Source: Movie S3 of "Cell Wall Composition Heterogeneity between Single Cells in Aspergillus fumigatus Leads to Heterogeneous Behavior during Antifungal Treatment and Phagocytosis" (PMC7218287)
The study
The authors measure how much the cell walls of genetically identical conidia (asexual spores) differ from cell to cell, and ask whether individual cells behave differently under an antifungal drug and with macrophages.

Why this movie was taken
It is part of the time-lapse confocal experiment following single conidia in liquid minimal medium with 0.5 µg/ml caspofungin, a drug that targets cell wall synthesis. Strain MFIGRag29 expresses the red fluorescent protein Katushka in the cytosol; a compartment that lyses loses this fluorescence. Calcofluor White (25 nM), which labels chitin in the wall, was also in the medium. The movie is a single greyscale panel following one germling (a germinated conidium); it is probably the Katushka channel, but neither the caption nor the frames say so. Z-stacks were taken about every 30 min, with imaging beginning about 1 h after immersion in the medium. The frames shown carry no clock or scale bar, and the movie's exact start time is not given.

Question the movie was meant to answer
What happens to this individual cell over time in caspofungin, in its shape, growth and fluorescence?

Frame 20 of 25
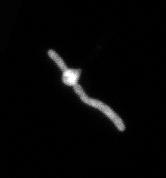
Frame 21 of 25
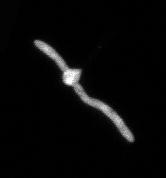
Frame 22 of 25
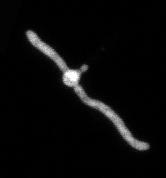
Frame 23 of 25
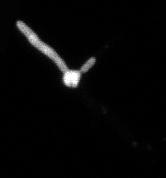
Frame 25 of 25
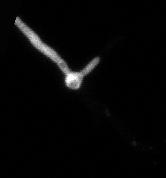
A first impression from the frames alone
The spore regrows through the site of its burst first tube, along the dead tube's line. Seen: the stub brightens at frame 21. At frame 22 a thin-necked process with a rounded end appears, and by frames 23-25 it is a straight tube aligned with the first tube's remains, which continue beyond it. It looks slightly narrower than the other live tube. Established: earlier notes cite reports of Aspergillus growing new hyphae inside the empty wall after caspofungin lysis (PMC8376064). Inference: the spore reuses the dead wall as a sleeve, which could guide the new tip and share the mechanical load while its own wall is glucan-poor. Growth beside the old wall would look similar at this resolution.

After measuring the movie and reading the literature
Spore regrows along its own burst tube
In one fungal spore whose first tube burst under an antifungal drug, a new tube later left the same stub and followed the dead tube's faint remains, probably inside the old wall, a form of recovery already described for this fungus.

This is one event in one cell, and the test that would settle it, seeing two nested walls, cannot be run without a wall channel. The one comparable stub in the other movies (S2) did not regrow.

A spore germinating in caspofungin loses its first tube between frames 13 and 14. The body and a short stub stay bright and a faint remnant marks the dead tube. Two other tubes form. At frame 22, about 4.6 h after the loss (interval), a process leaves the old stub and its tip reaches 20, 31, 33 and 33.6 px from the body centre by frame 25. The observation is real.

After lysis the dead tube swung from about 57 to 43 degrees while the other tubes' bases hardly turned. The new tube lies up to 7.7 px from the first tube's original axis, but within about 1 px (2.4 px in frame 25) of the remnant beyond its tip. It follows the shell.

Is it inside? A speck in the remnant jumped outward by 4-5 px as the tip came up behind it, under two registrations. Light in the far remnant rose from 248-494 to 709-740 in frames 24-25, with no rise in empty strips or in the S2 remnant. Both fit contents being pushed ahead. But specks can shift about 3 px with no tip behind them, and the far end of the shell may also have moved, so a tube outside that pushes the shell is possible. I put growth inside the wall at 78%.

Guidance by the old wall fits but is untested. Load sharing has no evidence: the new tip nearly stalled after frame 23, as did the free NW tip, and the slight narrowness is near the blur limit. A septum at the stub is inferred.

S1 died and drug-free S4 shows no lysis, so neither tests the claim.

The source paper says such cells recover 'by regrowing' and cites intrahyphal extension after tip lysis, without applying it to this cell; Figs 1 and 5 do not show it. Intrahyphal growth in caspofungin-lysed A. fumigatus is already published (PMC4576100; PMC12884456). What remains is a tentative detail: old material shifted outward by a late-growing tip.

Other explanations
1. A branch outside the dead wall, lying along it and pushing or dragging it: about 18%. For: the ghost swings a further 3-4 deg as the tip appears, its far end may shift, and a projection cannot separate touching tubes; the offset in frame 25 is 1.7-2.4 px. Against: near-colinear with the ghost ahead in frames 22-24; speck and light move outward ahead of the tip.
2. The old tube's membrane heals and refills: about 2%. Against: a short rounded tip advances over four frames about 4.6 h later, rather than the whole tube relighting.
3. Chance emergence on that bearing: about 1%. Against: same stub, same swung line.
4. Splice, drift or display artefact: under 1%. It persists through four frames and two registrations.

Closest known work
Nearest: PMC4576100 (opened). A. fumigatus under caspofungin: tips lyse, septa form, and intrahyphal hyphae grow within dead cells; called the first example after echinocandin. Same behaviour; differs in dose (32 ug/ml) and in DIC/CFW imaging of hyphae.
PMC12884456 (opened): live intrahyphal growth from the apical septum into the lysed compartment, and a retrograde case into the lysed spore compartment. It also reports that germlings lacking septa do not regrow once lysed. Here growth goes from the surviving spore body out along its first germ tube.
PMC8376064 (opened) and PMC11069582 (opened): state that new tips grow from the apical-most septum into lysed compartments.
PMC5610538 (not in the open collection): known by title only.
PMC3334906 (opened): no regrowth of lysed tips within hours; contrasts.
PMC13321839 (opened): nothing on this in the passages read.
Left as new: at most the delay and the shift of old contents, n=1.

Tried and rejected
Wide-sector sums of ghost light: contaminated by halo and already rising in frames 21-22 (869, 936); replaced by a flanked strip with empty-strip and S2 controls.
Fixed far end of the ghost as proof that only its contents moved: withdrawn; the end is too noisy and may have shifted.
Width as proof of nesting: difference too near the blur.
Whole-cell rotation: other tubes did not turn.
Stall as an effect of the sleeve: the free tip slowed too.
Speck fading as a sign of regrowth: S2 fades without it.
SE ghost in this movie as a control: its specks stay within about 1-3 px, but over only three frames.
Stub-like bump in S1 frame 14: seen one frame before that cell lysed; not usable.

